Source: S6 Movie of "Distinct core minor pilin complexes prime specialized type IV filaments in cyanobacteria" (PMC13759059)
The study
The authors compare minor pilins, low-abundance subunits of type IV pili (thin surface filaments built mainly from the major pilin PilA1), in the cyanobacterium Synechocystis sp. PCC 6803. They delete minor pilin genes and examine the pili of the mutants.

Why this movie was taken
It is one of seven example movies, one per strain (wild type and six mutants), used to look at pili on live cells. This strain lacks the minor pilin gene pilX2 and carries PilA1(T77C), whose added cysteine lets Alexa Fluor 488 maleimide label the pili. Cells were grown on motility plates for 8 days, labelled, and immobilised on 2% agar pads. Single-panel confocal view: Alexa Fluor 488 (labelled PilA1) appears green and chlorophyll autofluorescence (cell bodies) red; the colours are inferred from the methods. Recorded for 10 s at one frame per 2 s, played at 5x real time; the file contains repeated frames. Printed clock, 0 to 10 sec. Scale bar 5 µm.

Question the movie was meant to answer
What do the pili on ΔpilX2 cells look like, and does their number or length change over 10 s?

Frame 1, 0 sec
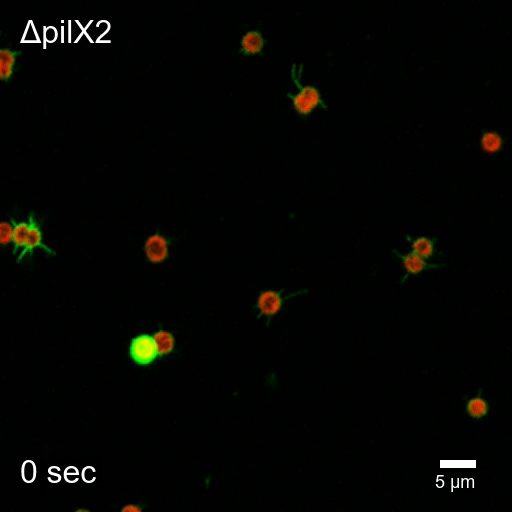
Synechocystis cells move over surfaces with type IV pili, filaments of PilA1 that an envelope-spanning machine extends and pulls back. In work on these systems, the ATPase PilB1 drives assembly from PilA1 held in the inner membrane and PilT1 drives disassembly back into it, so an attached pilus drags the cell along. Minor pilins are scarce subunits, some of which are thought to help start filaments or sit at their tips. Here PilX2 is missing, and the maleimide dye on the PilA1 cysteine tests whether cells still build pili and whether these lengthen or shorten within 10 s.

At the start, cells lacking PilX2 clearly carry pili, so PilX2 is not essential for assembling them. Piliation is uneven: the paired cells in one cluster bristle with filaments, several cells bear a few reaching about 3–4 µm, roughly a cell diameter or more, and others show only stubs or none, though pili outside the optical section would be missed. Many cell outlines also carry label, perhaps surface PilA1 or short pili. The closely joined pairs are probably dividing or newly divided. One intensely labelled cell shows no resolvable pili; its envelope is probably damaged, letting dye reach internal thiols. A single frame cannot show whether any pilus is extending or retracting.

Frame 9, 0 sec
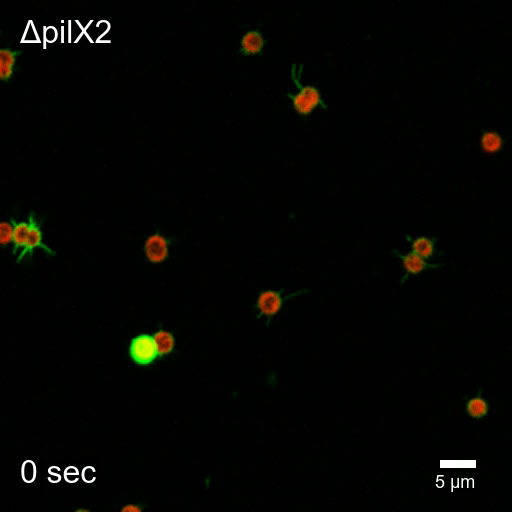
The cells and their pili show no change, because the clock still reads 0 sec and this is the same recorded moment repeated. The unchanged pili therefore say nothing yet about whether PilX2-lacking cells extend or retract them; that test begins with the next 2 s exposure.

The held view does sharpen one comparison. The cell touching the intensely labelled one keeps a dark, chlorophyll-rich interior with only a faint rim of label and one or two short, dim pili. Two adjoining cells given the same dye thus took up very different amounts, which fits the idea that the bright cell has a leaky envelope, though the frames do not test this directly. Its glare could also hide any short pili of its own, so it should not be counted as a cell without pili.

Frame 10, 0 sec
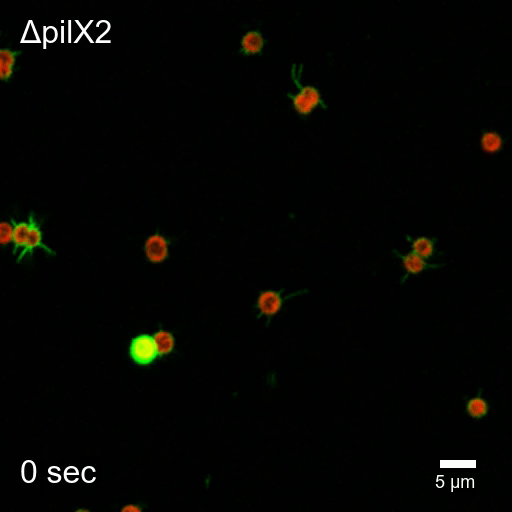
The cells still show no change: the clock remains at 0 sec and this is the same exposure repeated, so it adds no evidence on whether pili lacking PilX2 extend or retract.

The isolated cell near the centre makes a useful reference for the coming frames. It carries one gently curved pilus of about 4 µm alongside several stubs of roughly 1–2 µm on other sides, so pilus length differs within a single cell as well as between cells. In type IV pilus systems each filament is built by its own envelope machine, so the stubs could be growing, retracting or stalled, or could be longer pili leaving the optical section. Changes in length between exposures would help separate these, provided the filament stays in focus. Faint label away from any cell is perhaps shed pilus material, though out-of-focus debris would look similar.

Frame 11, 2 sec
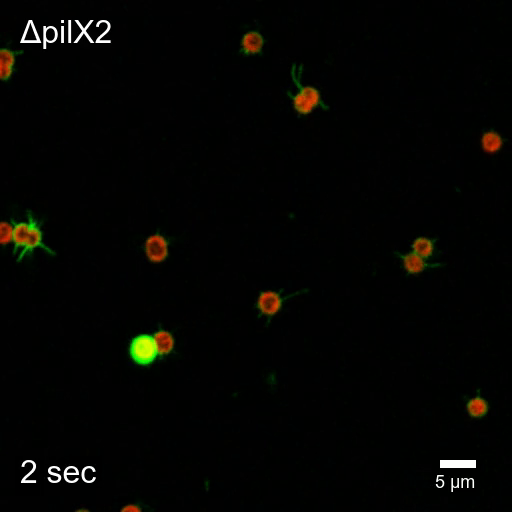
The cells keep most of their pili over this first real 2 s interval, so without PilX2 the filaments can stay extended. The isolated central cell still holds its roughly 4 µm pilus at about the same length, and the two long side-by-side pili on the joined pair in the upper field also persist, as do the main filaments of the bristling pair.

The fastest change is in the two touching cells at right: a pilus of about 1.8 µm pointing down from the lower cell is now only a stump of about 0.6 µm at the same base, while its neighbours remain. If PilT1 pulled it in, it shortened by at least about 0.6 µm/s; labelled PilA1 pili of another cyanobacterium, *Thermosynechococcus*, retract at about 2.3 µm/s (PMC9090330). A stump left in place favours shortening over the whole filament swinging out of the optical section, although breakage or bending of the outer part would look the same. A short, bright piece of label about 1 µm long beside the upper of these cells also vanishes. It shows no clear connection to the cell, so it was perhaps a loose pilus fragment drifting away.

No cell body shifts detectably, so nothing shows a pilus pulling a cell.

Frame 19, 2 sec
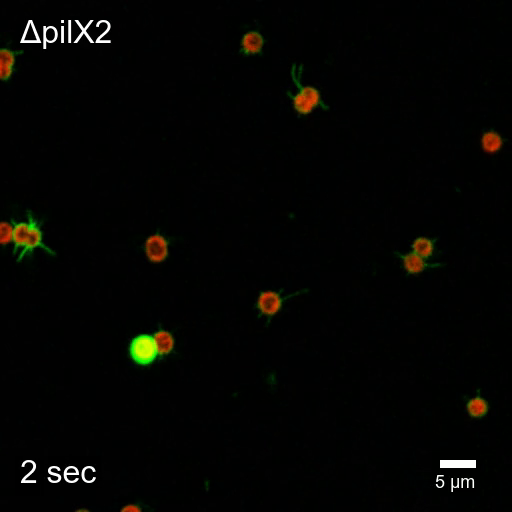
The cells and their pili show no change, because the clock still reads 2 sec and this is the same exposure. It therefore cannot show whether the pilus that became a stump on the two touching cells was retracted, broke or bent out of the optical section.

The held view does show how the bristling pair arranges its pili. Filaments radiate from several sides of both joined cells, so cells lacking PilX2 can place pilus machines around much of their surface. That matches the even distribution around the spherical cell believed for *Synechocystis* (PMC12288463); rod-shaped bacteria such as *Pseudomonas*, by contrast, typically carry type IV pili at their poles. The cell touching this pair shows few or no resolvable pili despite receiving the same dye. That contrast probably reflects a real difference in how many pili each cell has extended, although pili above or below the focal plane, or already broken off, would also be missed.

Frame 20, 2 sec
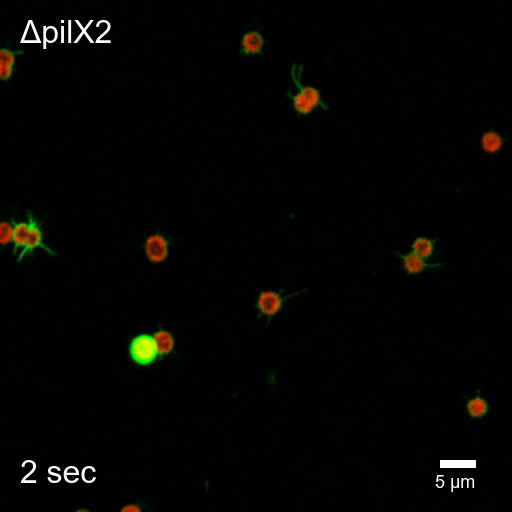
The cells and their pili show no change: the clock still reads 2 sec and this is the same exposure, so it adds nothing on whether cells lacking PilX2 extend or retract pili.

The isolated central cell extends the earlier point about pilus placement. Although it shows no sign of dividing, it carries its long pilus and several stubs on different sides, so all-round placement is not limited to the bristling pair. Its long pilus is labelled along its visible length but is fainter than the filaments on that pair. Type IV pili are only several nanometres thick, far below what light microscopy resolves, so one line of label could be a single pilus or a bundle. The pair's stronger filaments may therefore be bundled, although heavier labelling or better focus would look the same.

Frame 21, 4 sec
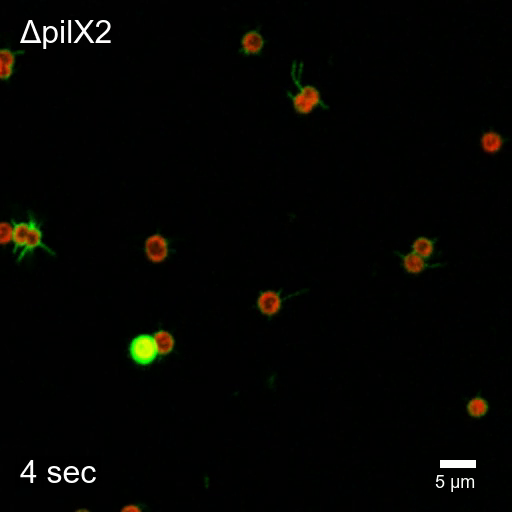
The isolated central cell loses two short pili from the same side in this interval while keeping its long one. Its downward pilus, about 1.7 µm until now, is reduced to a stub of about 0.8 µm at the same base, and a stub of about 1 µm beside it is gone. The remaining stub is nearly as strongly labelled as before, so the filament has lost its outer part rather than faded along its length. This suits retraction at roughly 0.5 µm/s or more, with PilA1 returning to the membrane, although breakage, or bending of the tip out of the thin optical section, is not excluded. The stump on the two touching cells has also gone, completing the loss begun there.

The longer pili are steadier, so losing PilX2 does not make every filament retract together. The central cell still holds its roughly 4 µm pilus, now patchier along its length, and the bristling pair keeps its main filaments. On the upper joined pair, the two side-by-side pili look straighter and reach about 0.3–0.5 µm farther. That could be slight extension, but thermal bending of flexible filaments would give the same shift. The upward pilus on the lone cell at lower right looks shorter and fainter, which one exposure cannot explain. No cell is visibly dragged.

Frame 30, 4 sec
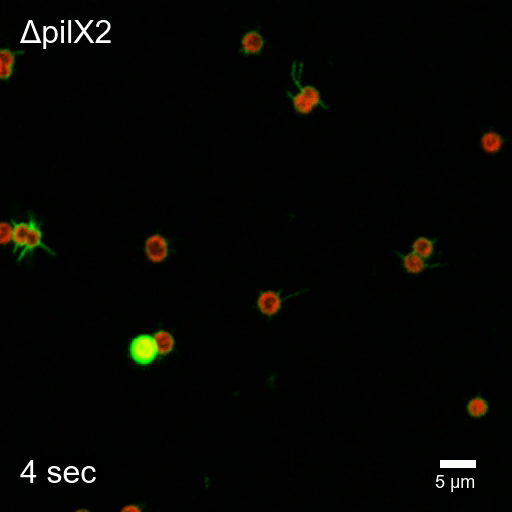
The cells and their pili show no change: the clock still reads 4 sec and this is the same exposure, so it cannot show how the central cell lost its short pili.

The held view does show the state of the cells behind these pili. In several of them, most clearly the isolated central cell and the upper of the two touching cells, chlorophyll forms a ring around a dimmer centre. This fits the known layout of *Synechocystis*, with thylakoid membranes stacked near the cell edge around a central cytoplasm holding the DNA. These cells therefore look intact, so neither the pili they keep nor those they lose are likely to reflect gross damage. The frames cannot show whether they have the ATP that pilus motors need.

The two touching cells also carry label where they meet. It could be short pili bridging them, as type IV pili also support cell aggregation in *Synechocystis* (PMC7076178), or simply the labelled rims of two cells overlapping.

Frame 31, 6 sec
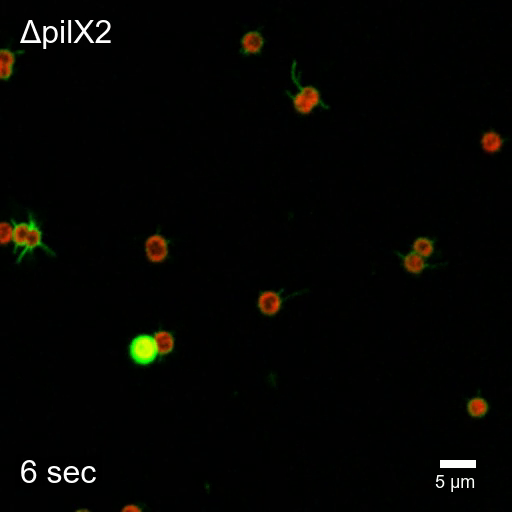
The joined pair in the upper field gives the clearest pilus change so far. Of its two long side-by-side filaments, one remains at about the same length, while the other has lost its outer 1.4 µm and now ends about 1.5 µm beyond the point where the two filaments separate. If PilT1 pulled it in, PilA1 was removed at about 0.7 µm/s or more, and PilX2 would not be needed for such retraction. The remaining part keeps its position, with label close to its earlier level. That suits a filament caught partway through shortening better than one tilting out of focus, which should dim along its length, but breakage or bending of the tip is not excluded.

The central cell's downward pilus, already halved at 4 s, has now disappeared. Two successive steps at the same place again look like progressive shortening. That cell keeps its long, faint pilus and the bristling pair its main filaments, so any retraction is not coordinated across cells. The upward pilus on the lone lower-right cell is a little longer again, which weakens the case that it was being retracted.

No cell body shifts, so any retracting pilus was probably unattached or too weakly anchored to move its cell.

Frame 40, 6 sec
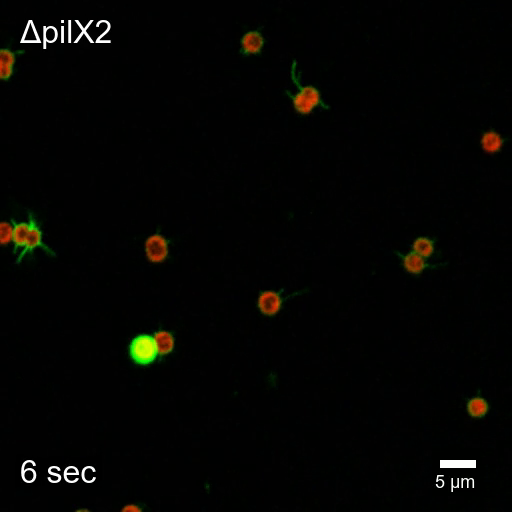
The cells and their pili show no change: the clock still reads 6 sec and this is the same exposure, so it cannot show whether the shortened filament on the upper joined pair was retracted, bent or broken.

The held view does show two pili of very different length leaving the same side of the isolated central cell: a stub of about 1 µm beside the faint filament of roughly 4 µm. Two machines so close together probably draw on much the same membrane pool of PilA1, so a local shortage of subunits is an unlikely reason for the stub. More probably each machine starts, stalls or reverses on its own, as seen for type IV pili in other bacteria, although the stub could be a longer pilus tilted out of the optical section. PilX2 is absent from the whole cell, so its loss alone cannot explain the difference between the two.

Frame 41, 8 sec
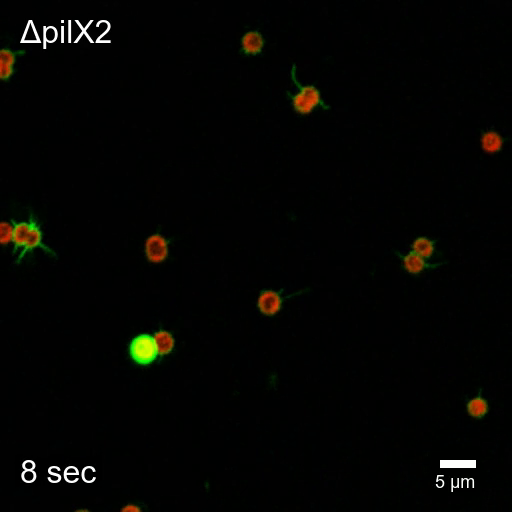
The upper joined pair loses the rest of its shortening filament in this interval. The spur that reached about 1.5 µm past the point of separation at 6 s is gone, so anything left lies within the single line the two filaments share near the cell. Shortening in two consecutive intervals suits a pilus being pulled in stepwise, probably by PilT1, better than one random tilt out of focus. The surviving neighbour curves differently and ends about 0.5 µm closer to the cell, but bending of a flexible filament accounts for that as well as slow retraction would.

The other cells hold their pili, so most longer filaments lacking PilX2 stay extended for at least 8 s. The central cell keeps its long, faint pilus, and the bristling pair its main filaments. The right-hand pilus of the two touching cells changes its curve at similar length.

The lone lower-right cell's upward pilus is clearer again, at about 1.7 µm. It has faded and recovered in place, which suits a filament tilting through the optical section better than motor-driven shortening, although regrowth is possible. Losses seen in only one interval are therefore weaker evidence for retraction. No cell body is dragged, so no pilus is visibly doing work on a cell.

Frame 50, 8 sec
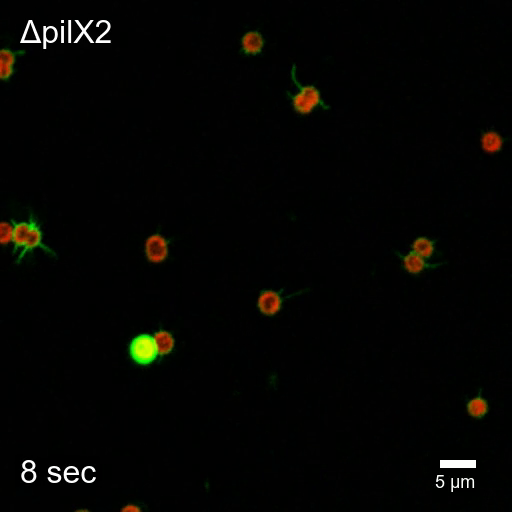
The cells and their pili show no change: the clock still reads 8 sec and this is the same exposure, so it cannot show whether any pilus lacking PilX2 is extending or retracting.

The held view does show uneven label along the right-hand pilus of the two touching cells, which is brighter over roughly its first 1.5 µm and fainter toward the tip, about 3 µm out. Type IV pili grow by adding pilins at the base. If the dye reached mainly exposed PilA1, growth from unlabelled subunits after staining should leave a dimmer base. The bright base gives no sign of that, though labelled subunits recycled from retracted pili could hide it. More probably a shorter pilus lies alongside the longer one near the cell, or the tip tilts out of the optical section.

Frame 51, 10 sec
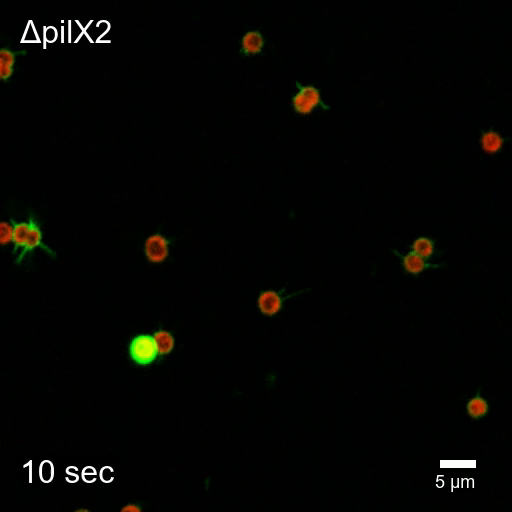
The upper joined pair has probably retracted its remaining long pilus: about 4 µm long at 8 s, it is now a stub of roughly 1.3 µm at the same base. Removing about 2.4 µm within 2 s needs at least 1.2 µm/s, plausible for a PilT1-type motor returning PilA1 to the membrane, since labelled pili of *Thermosynechococcus* retract at about 2.3 µm/s (PMC9090330). Its partner shortened in the two intervals before. A separate stub of about 1.3 µm on the same side of the pair, steady until now, is lost as well, so this side sheds two pili within one interval. Together these make retraction more likely than chance tilting, and the 0.5 µm shift at 8 s may have been its start. Breakage or loss of focus remains possible.

The pair's kinked pilus on the other side persists at about 1.7 µm, so any retraction is local. The central cell, touching cells and bristling pair keep their longer filaments. One pilus on the cells at the upper edge of the field ends about 0.7 µm farther out than at 0 s, having crept outward while its cell stayed still. This could be slow extension, but at less than 0.1 µm/s it is far below the 1.6 µm/s extension reported for *Thermosynechococcus*, so straightening or tilting is at least as likely.

The upper pair stays put, so the lost pili were probably not pulling against a firm attachment.

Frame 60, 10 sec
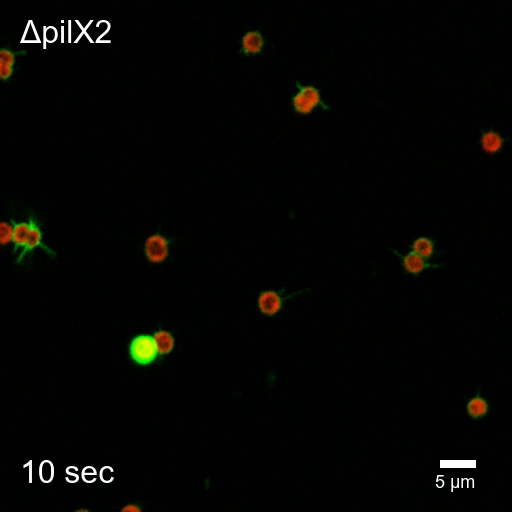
The cells and their pili show no change: the clock still reads 10 sec and this is the same exposure, so it cannot test the proposed retraction further.

The held view does show how one-sided the losses on the upper joined pair are. The side that carried two long pili and a short one keeps only a stub of roughly 1.3 µm, while the kinked pilus of about 1.7 µm on the other side remains. Motor placement could produce such an asymmetry: in *Synechocystis* the extension ATPase PilB1 gathers in a patch on one side of the cell and can move elsewhere within minutes (PMC4758948). If a patch had left this side, retraction would win there. This is a guess, because the movie does not label any motor.

The scarcity of extension is weak evidence. Maleimide labels PilA1 it can reach during staining, so pili built afterward from unlabelled membrane subunits would be dim or invisible. PilX2-lacking cells therefore keep most of their longer pili over 10 s but lose several, mainly short ones, on a few cells.

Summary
*Synechocystis* type IV pili are PilA1 filaments that, in work on these systems, PilB1 assembles from pilins in the membrane and PilT1 disassembles. Cells lacking PilX2 still build them. At 0 s one joined pair bristles with pili, other cells carry a few of up to about 4 µm, and some show only stubs or none.

Most longer pili persist to 10 s, including those on the bristling pair and the isolated central cell. The losses are local. A downward pilus on the two touching cells shrinks from about 1.8 to 0.6 µm by 2 s and is gone by 4 s. The central cell loses one stub by 4 s, and its 1.7 µm downward pilus is halved by 4 s and gone by 6 s. On the upper joined pair, one of two side-by-side long pili loses 1.4 µm by 6 s and the rest of its separate part by 8 s. The other loses about 2.4 µm between 8 and 10 s, leaving a stub of about 1.3 µm, and a short pilus on the same side goes with it.

Stepwise shortening with the base left in place makes PilT1-type retraction plausible, at minimum rates of about 0.4–1.2 µm/s. Labelled pili of *Thermosynechococcus* retract at about 2.3 µm/s (PMC9090330). Breakage or loss of focus is not excluded. No cell is visibly dragged.

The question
The movie answers this partly. ΔpilX2 cells carry thin, flexible pili that are unevenly distributed and arise around the cell, from stubs of 1–2 µm to filaments of about 4 µm (0 s). Most of the longer ones keep their length over 10 s, but six pili on three cells or pairs are lost or strongly shortened: on the touching cells (0 to 4 s), the central cell (2 to 6 s) and the upper pair (4 to 10 s). I saw no clear new pilus. The only candidate for lasting elongation is one on the cells at the upper edge, which reaches about 0.7 µm farther by 10 s and may only have straightened.

The wild-type movie shows more pili per cell in a denser field, at least one filament beyond 10 µm, and many loose labelled pieces, whereas this field has very few. ΔpilX2 cells therefore look less and more shortly piliated here. With one field per strain and possibly different labelling, this is a hint and not a measured defect. One optical section every 2 s cannot firmly separate retraction from bending or breakage.

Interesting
1. The upper pair lost two long pili and a short one from the same side within about 6 s, while a pilus on its other side stayed. Neighbouring machines may share a local retraction signal, or PilB1 may have left that side, as its patches are known to move (PMC4758948). The two long pili, which share one line near the cell, may also have been associated. Confidence is low. Fast imaging through depth with labelled PilB1, with and without PilT1, would test this.

2. Clear lasting changes were nearly all losses, while one pilus on the lone lower-right cell faded and returned. Retraction may outpace extension, perhaps through light stress or because dye-bearing PilA1 reassembles poorly. New, unlabelled pili would also be missed. I am moderately sure of the bias in this field, and unsure of its cause. Lower light doses and a second dye added later would help.

3. The bristling pair carries many pili, but the cell touching it few or none, despite shared genotype and dye. Cells may differ in PilA1 supply, motor activity or cell-cycle stage. I am fairly sure of the contrast in this optical section. Counting pili in full stacks with a PilA1 expression reporter, followed through division, would test this.

